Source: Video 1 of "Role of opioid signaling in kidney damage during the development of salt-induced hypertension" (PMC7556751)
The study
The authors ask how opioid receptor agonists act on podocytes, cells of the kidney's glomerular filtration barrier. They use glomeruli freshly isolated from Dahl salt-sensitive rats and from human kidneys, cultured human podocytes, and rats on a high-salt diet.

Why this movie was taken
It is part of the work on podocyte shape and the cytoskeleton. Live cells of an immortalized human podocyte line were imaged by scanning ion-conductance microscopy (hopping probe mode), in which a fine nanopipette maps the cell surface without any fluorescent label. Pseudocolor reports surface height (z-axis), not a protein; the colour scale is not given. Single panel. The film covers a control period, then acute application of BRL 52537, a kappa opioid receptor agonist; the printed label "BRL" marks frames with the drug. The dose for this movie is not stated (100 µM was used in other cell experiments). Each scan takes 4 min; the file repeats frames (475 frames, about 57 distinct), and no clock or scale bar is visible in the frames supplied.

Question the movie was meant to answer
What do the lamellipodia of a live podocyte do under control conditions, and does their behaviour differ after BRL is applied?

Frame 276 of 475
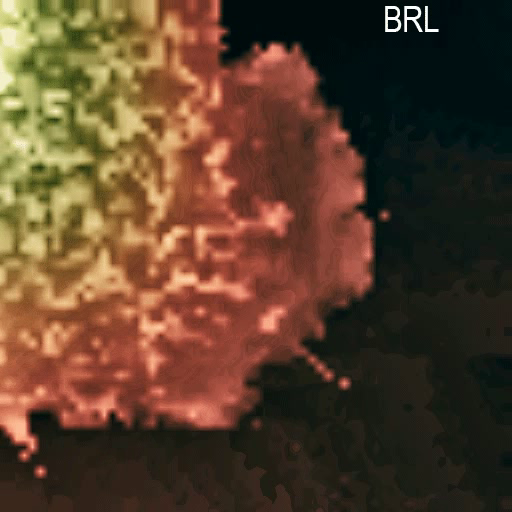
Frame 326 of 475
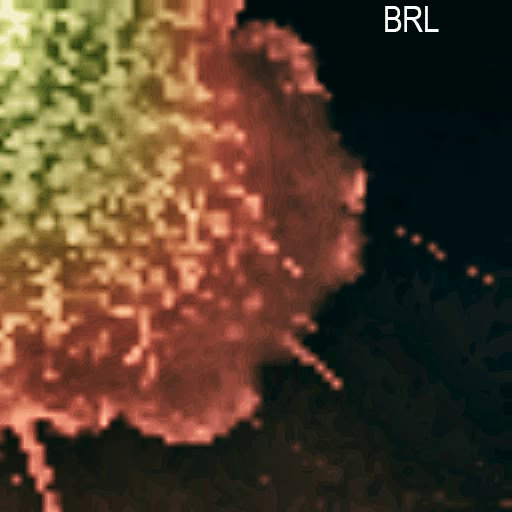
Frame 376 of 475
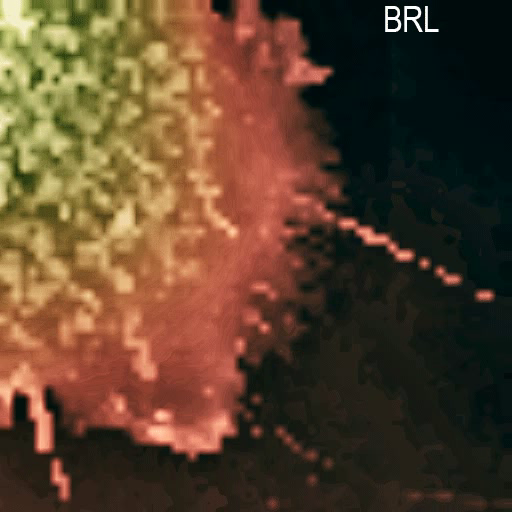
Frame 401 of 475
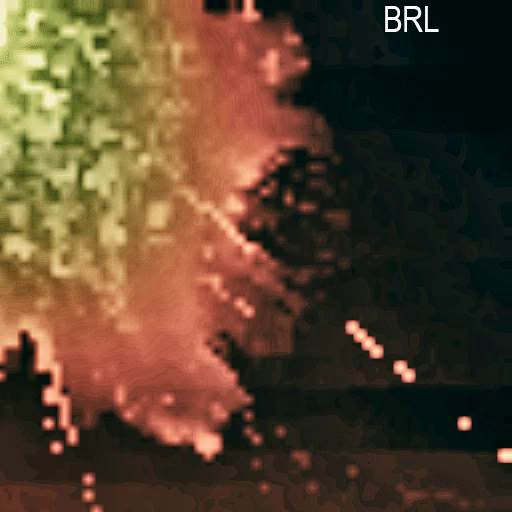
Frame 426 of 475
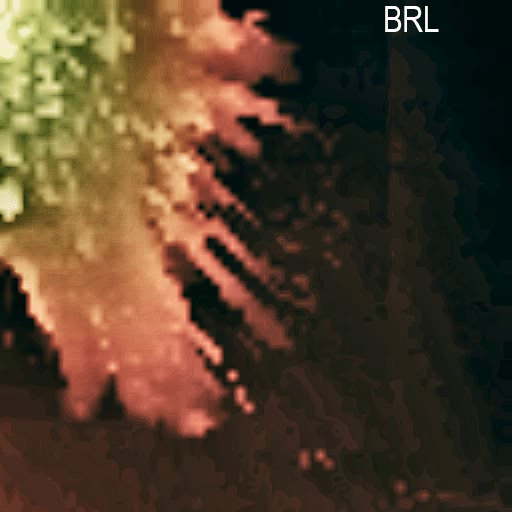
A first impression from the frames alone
Surface folds clear in a widening smooth skirt, beginning before edge loss. Seen: folds and bumps scattered through the inner sheet in control become fewer from about 301-326. A smooth skirt is clear at 352, before the large losses, and it becomes taller and broader at 376-401. Established: membrane folds and microvilli are a reservoir cells draw on when they spread or swell. Inference: the reservoir may be used up by continued spreading, raising membrane tension and stalling the edge; swelling or loss of cortical actin could also smooth the surface.

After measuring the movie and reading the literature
Retracting podocyte margin loses its surface folds
In the one kidney podocyte filmed, with no untreated comparison film, the folded surface behind the thin outer sheet kept its bumps while the cell spread and stalled, then lost many of them in a single 4-minute scan, when most of the edge was already pulling back.

What cannot be tested comes first: one podocyte, one film, no vehicle, and no record of tension, volume or actin. Neither a drug effect nor a mechanism can be assigned.

The first reader saw folds clear from the zone between thin sheet and cell body before the edge was lost, and proposed that spreading had used up stored membrane. The smoothing is there, in two parts.

The file contains 19 scans, nine control and ten labelled BRL. In the outer skirt, relief is clearly below the whole control range in 7 of 7 scans from scan 12 (0.40 falling to 0.29; control 0.476-0.600). That precedes the large edge loss, as the reader said. An earlier decline, at scans 8-9, is within control variation, and an early control scan also had a fairly smooth sheet, so dependence on the drug is not shown.

The folded belt behaves differently. Through scan 15 it shows no sustained fall (0.51; control 0.54 +/- 0.05), and then reads 0.30, 0.26 and 0.17. At scan 16 it falls in 5 of 5 sectors. The edge recedes in the same step in 4 of them and had begun receding one scan earlier in 3; in the fifth the edge did not change. Total edge loss rises from 85 to 172 native pixels. Clearance therefore accompanies retraction broadly, but is not tied to it everywhere.

Two mundane causes were tested. Coarser scanning would give similar relief but leaves a curvature signature that is absent, and one-pixel bumps are still resolved. Sliding the folded body away would require 6-8 pixels leftward or diagonally, while the edge moved about 1-3; yet movement contributes, because measured from the moving edge the belt falls less, 0.51 to 0.38. A deeper band falls from 0.65 to 0.37.

Reservoir exhaustion fits poorly: the belt still has folds at scan 15, after the stall began, and loses them as projected area falls. Contraction of the margin is my preferred reading at about even odds; swelling or microvillus breakdown remain open, the latter helped by the sector that cleared without edge change. Skirt brightness fell and then rose, but it only ranks height.

The source paper plots area and prints, without comment, a late image with a smooth margin in Fig 4C. Wrinkle loss in spreading cells is known, and podocyte edge retraction by SICM is published for cytochalasin D. What is left as new is a timing detail in one cell.

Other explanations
(a) Reservoir depletion by spreading, raising tension and stalling the edge: about 13%. For: outer skirt smooths before large edge loss. Against: the belt, in 5 of 5 sectors, still has its folds at scan 15, after the stall began (two sectors had dipped or were dropping); clearance comes as projected area falls. Tension unmeasured; reserves outside the view or invisible at about 0.3 um are not excluded.
(b) Local swelling: about 14%. For: skirt brightens as folds clear, and 1 of 5 sectors clears without edge change. Against: skirt dims during the earlier smoothing; brightness is not calibrated height.
(c) Calcium-, ezrin- or cortex-linked loss of microvilli: about 15%. For: clearance is abrupt, margin-wide and not strictly tied to local edge loss; BRL raises calcium in these cells (source). Against: belt clearance comes about 24 min after the label; no such molecule was imaged.
(d) Coarse sampling or display: about 3%. A 2x coarse simulation does reproduce the relief value (0.29), but its curvature signature is absent.
(e) Movement of the folded body: about 5% as the whole account. Moving scan 15 rigidly reproduces the belt value (about 0.30-0.32) only with a leftward or diagonal shift of 6-8 native px, about 2 um; upward shifts never do. The edge moved about 1-3 px, and the 14-20 px band measured from the moving edge also fell. It contributes.

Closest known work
Nearest: PMC8122765 (opened, passages): SICM of cultured human podocytes, growing edge area, then retraction after cytochalasin D. Same cell type, method and area readout; different drug; no fold or roughness measure in the passages read. Left as new here: the timing of fold clearance relative to edge loss, in one cell.
PMC5575107 (opened, passages): neutrophils lose wrinkles locally in phagocytosis and spreading. Same regional smoothing; there it accompanies area gain, by FRAP.
PMC3728925 (opened, passages): spreading epithelial cells draw on excess membrane; tension settles. Supports the general premise; AFM.
PMC3648797 (opened, passages): SICM, about 15% swelling at the soma front before movement; bears on rival (b).
PMC2777839 (opened, passages): long SICM recordings with slight lamellipodium retraction; 500 nm steps.
PMC8093965 (opened, passages): static SICM of glomerulus; method only.
PMC4592969 (abstract only): ezrin and membrane tension in MDCK cells.

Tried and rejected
Withdrawn from my first draft: 'smoothing was under way before the drug label' (scans 8-9 lie inside the control range), and 'folds clear only where or when the edge retracts' (1 of 5 sectors had no edge change and 3 of 5 had begun losing edge earlier).
Fixed-distance relief SD on interpolated images: mixed the rim with other edges; showed mainly the late drop. Gradient-spectrum grid size: noise. Absolute height from hue: colours fill a sheet, not a curve. Smooth-area counts: rise at scans 10-12 (98 to 273 px at one setting) but scan 1 already has 212, so no drug effect follows. A pixel-level fold density with another threshold shows the same late belt drop (0.68 to 0.28 over scans 15-17) but a weak skirt trend. Coarse sampling and rigid movement tested: neither suffices.

